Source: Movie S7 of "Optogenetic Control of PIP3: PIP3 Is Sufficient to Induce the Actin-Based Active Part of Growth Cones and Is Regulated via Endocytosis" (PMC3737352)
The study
The authors built a light-controlled PI3K switch to make the membrane lipid PIP3 at chosen places, and used it in cultured embryonic mouse hippocampal neurons to ask what local PIP3 does.

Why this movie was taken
It tests the switch away from neurite tips, in the middle of a neurite. The cell is a stage 2 neuron (several neurites, no axon yet) expressing plasmid #2: mCherry-tagged PHR-iSH plus membrane-anchored CIBNcaax. Light is designed to make PHR bind CIBN, bringing PI3K to the membrane. The single greyscale panel is mCh-PHR-iSH fluorescence; it shows where the switch protein is, not PIP3 itself. The red circle marks the illuminated area (405 nm laser, 10% power, one pulse every 10 s from time 0); a dot labelled 405nm is also printed. Confocal images every 10 s; the clock (apparently min:s) runs from -05:00 to 14:50, so the first 5 min precede illumination. No scale bar is visible; the file seems to repeat frames.

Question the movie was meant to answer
Does local PI3K activation in the middle of a neurite change the neurite's shape or behaviour, and if so where and when?

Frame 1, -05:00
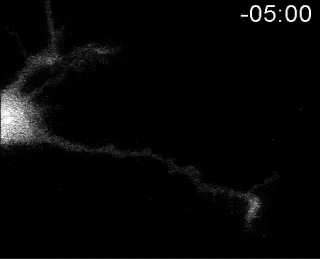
This stage 2 hippocampal neuron has sent out several neurites, none yet committed as the axon. Thin shafts, supported mainly by microtubules in such cells, connect the soma to actin-rich growth cones, where protrusion and retraction are normally concentrated. PI3K makes PIP3 from PIP2 in the plasma membrane, and in many cells PIP3 recruits regulators of Rac and Akt that promote actin assembly. In the switch, the iSH domain binds the cell's own p110 catalytic subunit, so light-driven PHR–CIBN binding should bring active PI3K to the membrane. The experiment asks whether a shaft, normally quieter than a tip, can respond to this signal.

Five minutes before illumination, the neuron is at baseline. mCh-PHR-iSH fills the soma and extends into every neurite without an obvious membrane rim, as expected for a mainly cytosolic protein; its brightness probably follows cell thickness, making the soma brightest and the shafts dim. The longest neurite is slender with slight swellings, and ends in a brighter, bent growth cone with a fine side process. Shorter neurites near the soma carry broader, ragged endings, suggesting spread growth cones. One frame cannot show which parts are moving, so the pre-light minutes must establish spontaneous activity.

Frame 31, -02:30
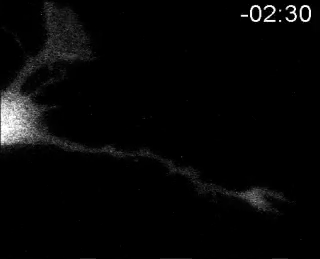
Still without light, the neuron keeps remodelling its tips while the long neurite's shaft holds its shape. The distal growth cone reorients within tens of seconds: its downward-bent lobe withdraws as the domain around the fine side process fills out, then it becomes compact, sprouts spikes and ends as a forward-pointing fork. It gains little length, so protrusion and withdrawal nearly balance. This speed fits actin polymerisation, retrograde flow and myosin contraction, probably with Rac and endogenous PI3K contributing, though none is visible here.

Near the soma, a growth cone on a slender side branch spreads back toward the adjoining neurite until a broad sheet fills the angle between them. Its dim, even mCh-PHR-iSH signal suggests a thin lamella filled with cytosolic probe, not membrane recruitment. The long shaft keeps the same bends and swellings, with only slight edge changes, so large sheets or lasting protrusions there after illumination would stand out; tip movements alone would not.

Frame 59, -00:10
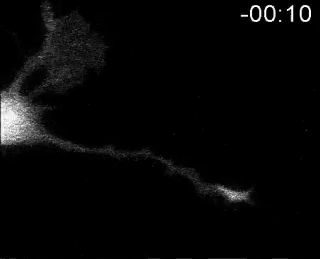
The neuron is pulling back its longest neurite before any light is given. The distal growth cone folds its fork into a single spear, briefly reopens as a small fan with a spike, then compacts and turns. In the last minute it draws back toward the soma, taking up the narrow neck behind it, while the shaft's bends and swellings hold. Its mCh-PHR-iSH signal brightens as it shrinks, probably because cytoplasm gathers into a thicker body rather than through recruitment. Actomyosin contraction outpacing actin assembly and adhesion could explain this, though neither is labelled.

Meanwhile the thin lamella near the soma advances outward and somaward along its neurite, developing a scalloped edge and reaching the fine process beside it, while its trailing part clears farther out. This suggests actin assembly at its leading side. Sheets can therefore arise beside a neurite without light, so the long shaft's own quiet record is the fairest control, and later tip retraction alone could not be credited to PI3K.

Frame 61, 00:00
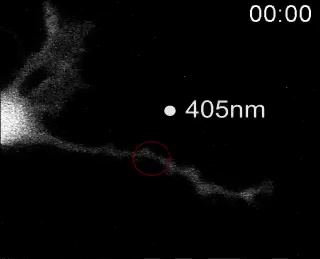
As illumination begins, the distal growth cone has reversed its retraction: its compact body has thinned into a narrow neck and a small node, and a dim lobe now reaches past the old tip. Its mCh-PHR-iSH signal falls by about 40% while the shaft just behind it brightens by about 60% and its swellings thicken, so cytoplasm gathered by the contraction has probably run back along the neurite. The earlier pull-back was therefore a passing contraction rather than a committed retraction.

Near the soma, the lamella has lost its broad outer margin, leaving spikes, while its inner part spreads toward the cell body. Withdrawal on one side and advance on the other suggest local shifts between actin assembly and contraction. These changes are large for 10 s, so recording may have paused before stimulation.

Within the illuminated shaft, the neurite keeps its bend and makes no protrusion. Its probe signal rises a little, but the shaft beyond it gains at least as clearly and the shaft on its soma side does not, so inflow from the growth cone explains this better than recruitment by a first pulse. The remodelling elsewhere is probably spontaneous, since PIP3 signalling would hardly have had time to reshape distant parts.

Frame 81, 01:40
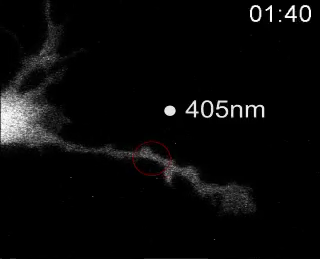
The illuminated shaft fills with mCh-PHR-iSH from the first pulses and then makes its first clear outgrowth. Its peak signal rises by 00:10-00:20 and reaches about 2.5 times the pre-light level by 01:10; the neighbouring shaft toward the soma brightens too, less near the cell body, while the soma and side neurite hardly change. This graded rise around the lit spot fits recruited switch spreading along the membrane, though cytoplasm entering a thickening shaft would look similar. A bulge then forms on the lower side at the distal edge of the lit area by 01:20 and becomes a short, blunt protrusion by 01:40. Probe arriving within seconds and shape changing after about a minute fits PIP3 building up over several pulses and driving actin assembly, probably through Rac. This stretch stayed quiet before light, so a response is plausible, but one protrusion is not yet proof.

The distal growth cone swings from one side to the other, thins to a spear, then spreads into a broad lamella without net lengthening; its earlier restlessness makes PI3K an unnecessary explanation.

Near the soma, the sheet travels off the side neurite onto the cell body, reaches the long neurite's base by about 01:00, then shrinks to a pointed remnant. Front advance with rear withdrawal suggests a travelling actin wave, already under way before light.

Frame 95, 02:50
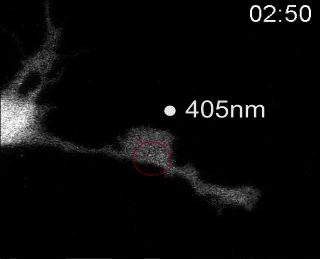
The illuminated shaft has now built a growth cone-like lamella where the neurite was only a thin cable. It starts at a small swelling on the upper side of the shaft's bend, which was already there before light: by 01:50 this has become a rounded dome, which passes the lit circle by 02:00, then widens along the shaft in both directions by 02:50. Sustained actin assembly at the sheet's edge, probably through PIP3 and Rac, would explain this. Its spread beyond the circle fits lateral diffusion of PIP3 or active switch, or self-sustaining actin growth. The opposite edge stays straight although it was lit too, so the existing swelling may have biased the side. The lower protrusion folded back and vanished by 02:00; the upper outgrowth was the lasting response. As the sheet fills, the soma-side shaft loses its extra mCh-PHR-iSH signal and returns almost to its pre-light level by about 02:10, as if its surplus had been drawn into the sheet.

No sheet travelled along the intervening shaft, which argues against a wave from the soma, whose own sheet shrinks to short spikes. The distal growth cone narrows from fan to club after 02:10, perhaps competing for actin, but it did this before light.

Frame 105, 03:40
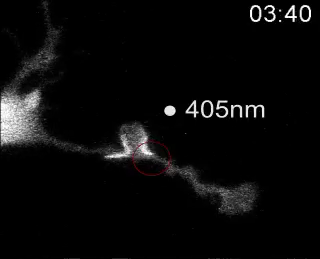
The illuminated shaft has switched from spreading its lamella to pulling in the lamella's flanks, although the light pulses continue. The sheet holds its breadth until 03:10 while shifting toward the soma. Between 03:20 and 03:30 both sides draw inward, and by 03:40 a rounded tongue stands on a narrow base, while the distal half of the lit shaft is a thin cable again. The outer tip barely retreats, so this is lateral withdrawal rather than complete collapse.

Intense mCh-PHR-iSH rims appear along the retracting sides and a somaward spike, but not along the outer edge. Folded or piled-up membrane and cytoplasm would explain this, with bound switch perhaps adding signal; recruitment at the lit spot alone fits poorly, since much of the rim lies outside it. Actomyosin contraction or lost adhesion probably drives the withdrawal, so PIP3 production apparently does not guarantee a stable sheet.

The distal growth cone broadens again, consistent with competition between the two sites, though its earlier cycling suffices. Near the soma, the spikes give way to a thick wedge.

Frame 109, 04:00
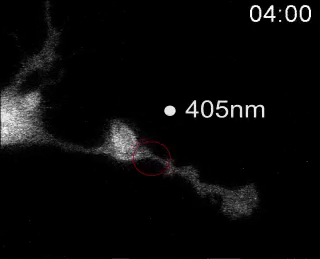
The outgrowth on the shaft is consolidating from a thin, rimmed tongue into a thick body that shifts toward the soma, out of most of the lit area. By 03:50 its intense rims have dissolved into a patch of mCh-PHR-iSH at the base, and by 04:00 the signal fills a compact oval straddling the shaft, with a dim web on its somaward side. Cytoplasm and membrane probably gathered there as actomyosin contraction continued, much as the distal growth cone brightened when it compacted before light.

The rims' loss within 10 s favours unfolding or redistribution of membrane over release of bound switch, since PHR–CIBN pairs typically last minutes in other cells. Bound switch and PIP3 carried with the membrane could keep the body active outside the circle, or its actin may now sustain itself; neither is labelled. The lit shaft itself bears only a low, dim flank. The distal growth cone stays broad, so this compaction is local.

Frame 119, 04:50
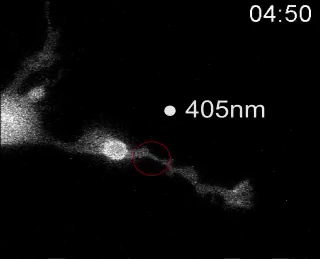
The light-induced outgrowth is now splitting into a contracting rear and an advancing front, and is moving toward the soma. The body draws in its outward tip between 04:10 and 04:30, then rounds into a sphere on the shaft by 04:40, just outside the lit circle. Meanwhile the dim web at its somaward side, now recognisable as a new lamella, widens steadily along the neurite. Actomyosin contraction behind and actin assembly ahead would explain this polarity. It resembles the travelling sheet near the soma; in other hippocampal neurons such actin waves mostly run tipward.

The sphere's mCh-PHR-iSH rim suggests membrane-bound switch, or cytoplasm pushed aside by organelles; its filled centre argues against a large empty vacuole. The lit shaft stays thin despite continuing pulses, with only a low flank, so it may be temporarily refractory or short of actin.

The soma's wedge pinches into a knob by 04:30, and the distal growth cone shrinks after 04:30, so contraction is not unique to the stimulated region.

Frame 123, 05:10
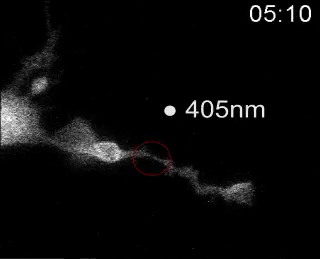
The light-induced outgrowth keeps advancing as a polarised unit: its front lamella heightens into a peak and runs along the neurite almost to the soma, fastest in the first 10 s, while the rounded body behind slides the same way. Actin assembly at the front, with contraction and membrane flow feeding it from behind, would explain this. Because the front is well outside the lit circle, it probably sustains itself or carries PIP3 with it. By 05:10 a dim haze also lies along the opposite side of the shaft, but it fades away gradually without the sharp edge of the earlier lamella, so it may be blur from the thick body as much as a second protrusion.

The sphere's centre dims, leaving a clearer mCh-PHR-iSH rim, which weakens my argument against a vacuole: a fluid-filled compartment, perhaps macropinosome-like, now fits better, though membrane-bound switch remains possible.

The lit shaft loses most of its low flank despite continuing pulses, consistent with refractoriness or depleted actin. Near the soma, the knob moves outward until a dark gap separates it from the cell body; any remaining link is too thin to see.

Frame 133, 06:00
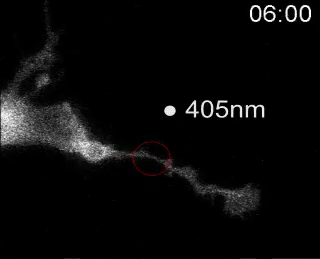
The wave-like outgrowth has reached the cell body. Its front lamella slows until 05:30, closes the remaining gap by 05:40, then fills the angle between soma and neurite as one broad sheet by 06:00. Actin assembly probably still drives the front, while the rear contracts: the trailing edge steepens and becomes a bright, straight mCh-PHR-iSH band running down to the rounded body. Like the earlier retracting rims, this band suggests gathered membrane and cytoplasm under tension. The body is drawn somaward more slowly, and its dim centre persists, supporting a lasting compartment. The edgeless haze on the opposite side weakens, while the only well-defined sheet remains on the upper side.

The lit shaft stays thin through further pulses, so PI3K recruitment there is apparently not enough to restart a sheet yet. Meanwhile the distal growth cone spreads into a wide lamella, well within its pre-light range; with the sheet near the soma expanding too, simple competition for actin looks less convincing. A faint strand reappears between the knob and soma, so the knob had probably not detached.

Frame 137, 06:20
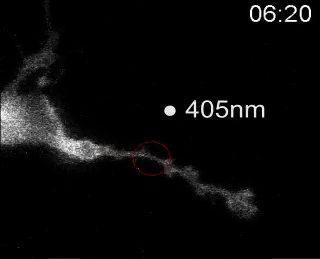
The wave-like outgrowth is now being absorbed into the cell body, because its rear withdraws while its front has no more neurite to cross. The sheet's trailing edge sweeps somaward at a steady pace, roughly twice as fast as the rounded body, so the edge bows into a concave arc between its upper corner and the body. That shape suggests a tense margin, probably actomyosin-rich, anchored at both ends. It stays bright in mCh-PHR-iSH, as expected if cytoplasm and membrane keep gathering there. The body elongates along the neurite with its dim centre intact, leaving a tapered, thicker stretch of shaft behind it, probably cytoplasm not yet cleared.

The lit shaft carries only a slight rise on its upper side, too small to call a second response. The distal growth cone contracts from a broad sheet to a lobed pad, and the knob near the soma shrinks and dims; both are within their earlier cycling, so neither needs a signal from the light.

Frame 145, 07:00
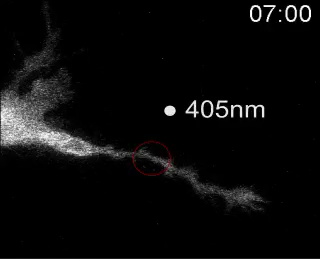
The wave-like outgrowth is not simply absorbed, as I suggested at 06:20: its retracting edge reverses and the sheet turns along the cell body. By 06:30 the bright mCh-PHR-iSH arc has dispersed and a dim, ragged lamella extends past it, suggesting that actin assembly overtook contraction and the gathered cytoplasm thinned back into a sheet. By 06:40 the lamella has merged with the soma's knob. It then fans outward there while withdrawing from the neurite, opening a deep notch by 07:00. Front advance with rear withdrawal again fits a travelling actin wave, although the knob may have contributed its own protrusion, so light need not explain the whole fan.

The rounded body left behind creeps somaward and stretches into a tapered thickening of the neurite base, its dim centre becoming patchy. The lit shaft is slightly thicker but grows no sheet, so refractoriness or insufficient signal remains possible. The distal growth cone narrows to a spear by 06:40, then spreads and extends spikes, continuing its usual cycle.

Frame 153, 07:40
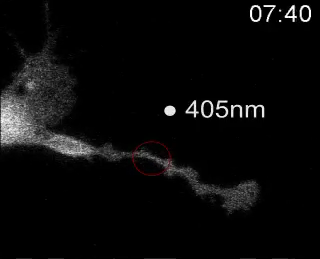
The lamella on the cell body has become a broad, rounded sheet by spreading sideways in both directions more than outward. It meets the side neurite between 07:20 and 07:30, closing the cleft to a small hole, and by 07:40 it also extends back toward the long neurite's base, largely refilling the notch. Its even, dim mCh-PHR-iSH signal fits a flat, actin-driven lamella, with a bright spot beside the hole probably marking thicker cytoplasm. Refilling the notch weakens my one-way wave reading at 07:00: the edge can re-expand where it had just withdrawn. The light's share in this sheet remains uncertain.

The rounded body has stopped creeping somaward. It stands out as a rimmed oval while the neurite narrows beside the soma, then lengthens as its dim centre partly fills in, so a stable vacuole looks less certain.

The lit shaft stays thin. A small bump forms just somaward of it by 07:40, too slight yet to call a second response. The distal growth cone draws in its spikes and spreads as a blunt paddle, as before light.

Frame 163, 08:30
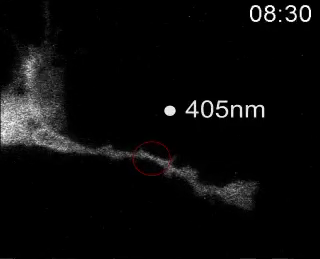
The lamella on the cell body is folding and pulling in at its margin while it seals against the long neurite's base. A bright mCh-PHR-iSH band crosses the sheet at 08:00, moves inward by 08:10 as a shallow notch opens at the edge, and disperses beside the soma by 08:20. A ruffle, or two overlapping lobes carried back by retrograde actin flow, would explain this better than switch recruitment so far from the light. By 08:30 the edge is straight down to the neurite, and signal concentrates beside the side neurite, where the sheet has probably thickened.

The rounded body had only paused at 07:40: it now slides into the neurite-soma junction with its rim and dim centre clear again. A second, darker pocket appears from 07:50 at the soma's corner, separate from the body's centre, where the thin sheet meets the cell body. It could be a thin spot or gap ringed by thicker cytoplasm, or another probe-excluding compartment.

The lit shaft stays thin, yet its mCh-PHR-iSH signal has roughly doubled from its low near 05:40 and is well above the pre-light level, so switch or cytoplasm has returned without restarting a sheet. The bump just somaward of it switches sides, then flattens; a tiny spike at the distal lit edge is equally inconclusive. The distal growth cone reshapes into a fan without advancing.

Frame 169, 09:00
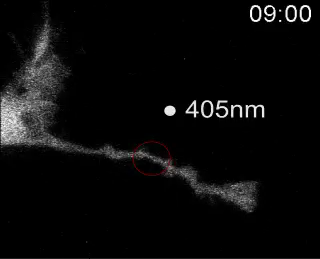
The rounded remnant of the light-induced outgrowth is merging into the cell body. Between 08:30 and 08:40 its closed mCh-PHR-iSH rim opens into a single band along the neurite's upper edge, and the body flattens as the neurite base thins. Its dim centre has not simply vanished: at 08:40-08:50 it lies beside the darker pocket at the soma's corner with only a thin brighter partition between them, and by 09:00 the two are nearly one broad dim area. The body's compartment may have joined that pocket, or both may be thin regions left as cytoplasm drains away; the images cannot decide.

The lamella's seal against the long neurite was brief: the sheet's lower edge withdraws toward the soma, reopening a notch, while its outer edge becomes ragged and pushes forward slightly. Meanwhile the bright patch beside the side neurite moves steadily outward and narrows into a spear along its shaft, so it was not just a local thickening of the sheet. Cytoplasm is probably being carried tipward, as with actin waves in other hippocampal neurons; nothing ties this to the light.

The lit shaft remains thin, its distal spike gone, and the distal growth cone keeps its fan shape.

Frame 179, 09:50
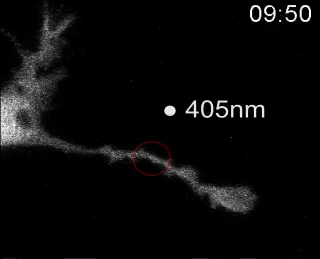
The lamella on the cell body is breaking away from the side neurite and shrinking toward the soma. A bright mCh-PHR-iSH band gathers along its boundary with that neurite by 09:20, then a cleft opens between 09:20 and 09:30 and leaves a spike at the sheet's corner. This fits membrane and cytoplasm folding at a retracting margin under actomyosin tension. Meanwhile the side neurite's spear spreads into a webbed fork by 09:50, suggesting that actin assembly resumes farther out as the sheet recedes.

At the long neurite's base, the broad dim area rounds up into a single oval by 09:20 and sharpens within the brighter soma cytoplasm by 09:50. It settles where the corner pocket had been since before the rounded body arrived, so it is not simply that body's centre carried in, although the two may have joined. Its clean outline now suggests a probe-excluding vacuole or large organelle.

The lit shaft remains thin, with only a small spike just somaward of it. The distal growth cone rounds up, then widens back along its neck as its front margin draws in, so its change is remodelling rather than elongation.

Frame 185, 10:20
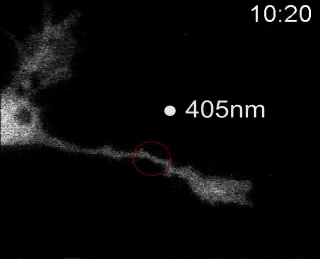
The distal growth cone slides back along its neck and fuses with a swelling that forms there. By 10:00 the neck's bend just beyond the illuminated shaft has enlarged while the growth cone narrows, forks and gives up its former front margin; the waist between them fills by 10:10, and by 10:20 one broad mass spans both, centred nearer the soma than before. This continues the backward widening seen at 09:50. In other hippocampal neurons, growth cones retract to merge with an arriving actin wave (PMC5741660), which would fit the fusion, but no wave crosses the lit shaft here. The swelling therefore arose locally or from the growth cone's own backward spread, probably with actin assembly behind and contraction in front. Lying so near the lit edge, it could have been biased by PI3K, but the lit shaft itself stays thin and ordinary remodelling would suffice. The tip withdraws slightly, and its front hollows between two spikes.

The soma's lamella also moves outward rather than shrinking into the soma: it rejoins the side neurite's web by 10:00, bares the soma's edge and forms a broad fan. The dim oval in the soma persists with a clear outline, supporting a stable probe-excluding compartment.

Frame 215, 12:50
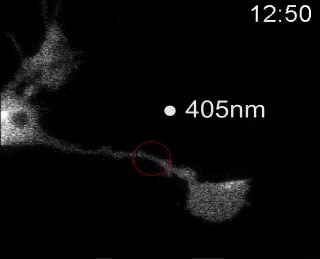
The distal growth cone is turning its assembly sideways instead of lengthening the neurite. After compacting into a bright bar by 10:40, it spreads a lobe to its lower side, becoming a rounded sheet by 12:50 while the tip does not advance. It now covers roughly twice its pre-light area and holds more mCh-PHR-iSH, so this is real enlargement rather than another change of shape. Around 12:00 ragged webbing appears along the lower neck, then mostly clears. By 12:20 the opposite margin is concave with an intense probe band, which dims by 12:50. This pattern fits actin assembly on one side and contraction or folding on the other; switch recruitment is less likely for the band, since it is far from the light and resembles earlier retracting margins. Whether spreading PIP3 helped the cone enlarge cannot be told.

The soma's lamella narrows and moves outward along the side neurite until about 12:00, as a tipward wave would, then compacts and rounds back somaward, so its travel is reversible. The soma's dim oval persists.

The lit shaft grows no sheet and becomes thinner and dimmer. With pulses continuing, the early outgrowth looks increasingly like a transient response, although refractoriness, limited actin or a weakening switch cannot be separated here.

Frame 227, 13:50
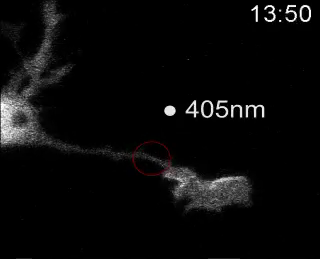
The distal growth cone is extending its sheet backward along the neck, toward the lit shaft, while its lower side withdraws. After 13:10 its somaward margin spreads steadily, merging with the neck and nearly reaching the circle by 13:40. The lower edge meanwhile pulls in, leaving a spike by 13:30 that probably marks a lingering adhesion. By 13:50 a cleft opens beneath the neck, with bright mCh-PHR-iSH margins, suggesting that contraction has overtaken the new sheet and folded membrane and cytoplasm there. The upper margin's band also persists, so it was not just a passing fold. PIP3 spreading from the lit edge could bias this somaward growth, but the sheet grew from the growth cone, and ordinary cycling suffices.

The soma's lamella resumes tipward movement: it narrows, thickens the side neurite farther out, and leaves a blunt side process. This fits a renewed actin wave. The lit shaft stays thin, and the soma's dim oval persists.

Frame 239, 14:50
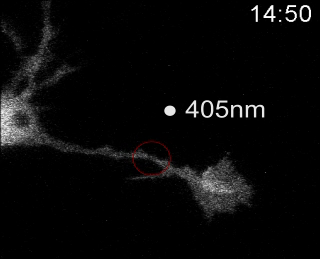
The distal growth cone regroups into a compact, spiky fan while the neck behind it clears. The cleft I read as contraction at 13:50 refills by 14:10; the neck sheet narrows from 14:20. The upper-margin mCh-PHR-iSH band moves inward as a dim lamella grows past it, ending as a central ridge by 14:50. This suggests renewed actin assembly outside a thickened fold. The cone stays about twice its pre-light size, yet the tip ends short of its usual reach in the first minutes, so enlargement has not meant elongation.

At the distal lit edge, a small web at 14:00 becomes a thin somaward spike that lengthens through 14:50. It enters space the cell had not occupied, so it is a growing filopodium-like process rather than a retraction fibre. PIP3 could have helped, but neck remodelling may suffice.

The side neurite thins near the soma, and the oval persists. The lit shaft ends without a sheet: the movie supports one local, transient mid-neurite outgrowth after light, with the growth cone's lasting enlargement and other later effects of uncertain cause in a single restless neuron.

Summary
This stage 2 neuron carries a switch in which light should bind mCh-PHR-iSH to membrane CIBN, bringing endogenous PI3K to make PIP3, which probably promotes actin assembly through Rac. Before light (-05:00 to -00:10), the distal growth cone and a lamella near the soma remodelled constantly, while the long neurite's shaft kept its form. Under pulsed light, probe signal in the lit shaft rose from 00:10-00:20, to about 2.5 times its pre-light peak by 01:10, and spread in graded fashion toward the soma. The shaft made a brief lower protrusion by 01:40, then a broad upper lamella by 02:50. From 03:20 the lamella's flanks withdrew and it compacted into a body beside the circle (04:00-04:40). A new lamella led this outgrowth somaward, reaching the cell body by 05:40 and filling the soma-neurite angle by 06:00; the body followed, merging by about 09:00. The lit shaft then stayed thin despite continuing pulses, growing only small spikes nearby. The distal growth cone shifted back onto its neck near 10:00 and roughly doubled its pre-light area by 12:50, while the tip ended slightly short of its early reach.

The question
The movie answers partly. Light on mid-neurite was followed, within seconds, by more probe in the shaft and, after one to two minutes, by a growth cone-like lamella on a stretch that had been quiet for five minutes (compare -05:00 with 02:50). The response was transient: the lit shaft was thin again by 06:00 and stayed so at 09:00 and 14:50, while the outgrowth had moved to the soma. No lasting branch formed, and the neurite did not lengthen. Timing and place favour a local effect of the switch, but this is one restless cell, PIP3 is not shown, the probe's rise cannot be separated from thickening, and no control for 405 nm light or an inactive switch is included. Later soma changes and the growth cone's enlargement cannot be assigned to light.

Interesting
1. The outgrowth left the lit area and travelled somaward with an advancing front and contracting rear (04:10-06:00). It may have become a self-sustaining actin wave. Local light-activated Rac1 can start such waves in other hippocampal neurons (PMC4805541), but waves there run mainly tipward (PMC5741660). The movement is clear, the mechanism a guess. Image F-actin and a PIP3 sensor together, and stop the light at 03:00.

2. The lit shaft made one large sheet and no second despite continued pulses, although its probe signal recovered by about 08:20. Refractoriness, actin shortage, PIP3 breakdown or switch fatigue could explain this; the recovered signal makes a simple lack of probe less likely. I am fairly sure of the pattern, not its cause. Vary pulse intervals, restimulate after rest, and measure membrane recruitment and PIP3.

3. The compacted body developed a dim centre with a bright rim (clear at 06:00), and a dim oval later persisted in the soma (09:50-14:50). The oval settles where a separate pocket had appeared at the soma's corner by 08:00, so it was not simply the body's centre carried in, though the two may have joined at 08:50-09:20. A macropinosome or vacuole remains possible. Fluid-phase dextran, a membrane dye and z-stacks would test this.

